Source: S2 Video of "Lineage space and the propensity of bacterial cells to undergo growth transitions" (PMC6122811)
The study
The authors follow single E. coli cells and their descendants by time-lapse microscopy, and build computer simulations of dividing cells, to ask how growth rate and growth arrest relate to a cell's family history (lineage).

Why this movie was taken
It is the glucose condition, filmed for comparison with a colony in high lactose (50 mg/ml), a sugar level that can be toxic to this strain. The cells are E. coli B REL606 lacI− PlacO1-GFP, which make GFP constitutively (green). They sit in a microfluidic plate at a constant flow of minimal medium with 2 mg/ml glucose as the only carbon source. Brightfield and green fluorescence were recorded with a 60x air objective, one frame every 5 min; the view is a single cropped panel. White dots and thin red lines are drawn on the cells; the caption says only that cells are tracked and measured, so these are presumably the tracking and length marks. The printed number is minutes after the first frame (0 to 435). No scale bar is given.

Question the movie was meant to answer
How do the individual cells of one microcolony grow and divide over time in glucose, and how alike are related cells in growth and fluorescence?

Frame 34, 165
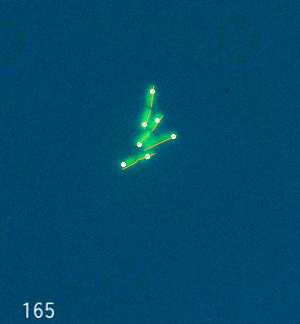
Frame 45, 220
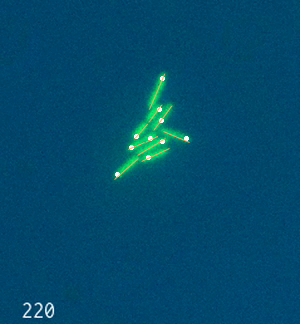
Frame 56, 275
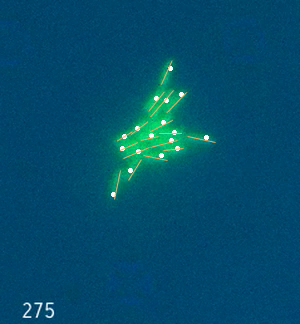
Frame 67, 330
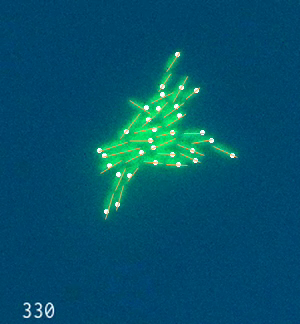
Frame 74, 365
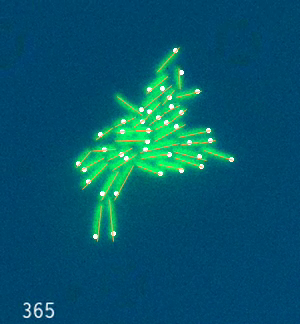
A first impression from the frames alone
Slow growth may start one generation before the slow sister pair. Seen: this cell divides by 220 min at a shorter marked length than most other mothers of its round. Its two short daughters then take about 115 and 150 min, against about 55-85 min for most cells. By rough reading of the marks, the mother already lengthened less than her sister between about 165 and 210 min. Inference: this could be a heritable slow state spanning two generations, a growth transition inside a healthy glucose colony, rather than an accident of small birth size. Adder size control would lengthen the cycle of a small newborn but would not by itself slow its exponential elongation.

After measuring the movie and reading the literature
Slow sister pair, but an ordinary mother cell
In one glucose-fed E. coli colony, two sister cells took 115 and 150 minutes to divide when the other 14 cells of their round took 55 to 85, but their mother divided on time and her growth could not be told apart from her sister's, so an earlier start of the slow spell is not shown.

The first reader proposed that a slow state began in a mother one generation before her two slow daughters. The daughters are real outliers; the early start is not shown. The deciding test, mother against sister, is underpowered, there is no second glucose colony, and brightfield is not available.

I followed the drawn marks. The mother, born at 150 min, divides at 220 min; her daughters divide at 335 and 370 min. Their 115 and 150 min cycles lie outside the 55-85 min range of the other 14 of 14 cells. Focus is worst at frames 57-60 and the right daughter's marks are unreliable there, but the pair lies end to end before and after. In frames 45-53 the pair's outer ends already separate at only 0.37 +/- 0.04 /h, while 3 of 3 measured neighbours grow at 0.50-0.67 /h; each daughter alone is too noisy to separate from them. Small birth length under an adder would predict about 66-74 min (assuming a 16 px increment), so the first reader was right that size control alone is insufficient.

The mother's cycle, 70 min, matches her generation (71.3 +/- 8.9), and her division length is at the short end of the range. Every estimate puts her rate below her sister's, but the differences, -0.10 (-0.36 to 0.11) and -0.16 (-0.57 to 0.20) /h, include zero and nearly vanish without frame 35. She is lowest of eight over the whole cycle, yet two of seven others are slower at 165-210 min. A modest slowing is therefore not excluded.

The source paper plots these cells. Fig 2f gives about 0.50 /h for the mother, slightly above her own mother and below her sister's 0.60, then 0.39 for one daughter, then 0.63 and 0.78 in that daughter's line. Fig 2h shows both long branches. This looks like a drop at the daughters' birth with recovery, followed in one daughter's line only. The text does not mention the pair. S1-S3 Figs show the lactose colony only. Division times and lengths were manually input, and I could not check the lengths independently from GFP.

Seen: the division times and the slow lengthening of the marks. Untested: cause and inheritance. Sister similarity and mother-daughter growth correlation are established in E. coli (PMC7932692, PMC6077223). Old-pole ageing points the wrong way here (pole ages inferred). What remains is one sister pair in one colony, already plotted; interest is low.

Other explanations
(1) Slow state spanning mother and daughters (first reader), about 15%. For: mother lowest of 8 over the cycle and below her sister in all estimates. Against: normal cycle, intervals include zero and the effect depends on frame 35, 2 of 7 others slower at 165-210 min, published rate above her own mother's.

(2) Mistracking or manual marking in blur as main cause, about 15%. For: D2's marks are only 14-19 px and jump in frames 57-60; a cousin's published trace falls from 25 to 15 px and its 0.27 /h appears to be fitted across a division drawn in Fig 2h (inference). Against: pair end to end before and after; neighbours' divisions account for the new dots at frame 60; slowness precedes the blur.

(3) Small birth size plus adder alone, about 5%. Predicts 66-74 min (assumed increment); the mark elongation is also low.

(4) Old-pole ageing, about 5%. From geometry (inference) the mother and D1 carry the older pole, but D2, with newer poles, is slower.

(5) Crowding, tilt or local constraint is a possible cause within the best reading, untested. The pair is interior, though D1 has a free outer end and 3 of 3 measured neighbours grow faster.

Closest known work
Nearest: PMC6122811 (opened; source) plots these same cells. Beyond it, what is left is only a remark that its two longest cycles in that generation belong to sisters.
PMC6077223 (opened, passages): positive mother-daughter growth-rate correlation in all E. coli datasets it analysed, CV 0.1-0.3. Differs: population statistics, no outlier pair.
PMC7932692 (opened, passages): E. coli sisters keep similar cycle time and size for several generations; growth rates diverge then re-converge. Differs: traps, statistics.
PMC9822260 (opened, passages): theory of sister and cousin interdivision correlations. Differs: no such case.
PMC6792439 (opened, passages): old-pole daughters have longer doubling times; D2 here goes the other way.

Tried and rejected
Automatic line lengths merged touching marks and lost dot-covered ends; curated. Automatic D2 tracker hopped to a neighbour at frame 47 and was discarded; ends hand-read. GFP edge along the D1-D2 axis: masked gaps made it unusable as an independent length, so all rates rest on the authors' drawn marks. Mother-sister difference: bootstrap and leave-one-out did not separate them.

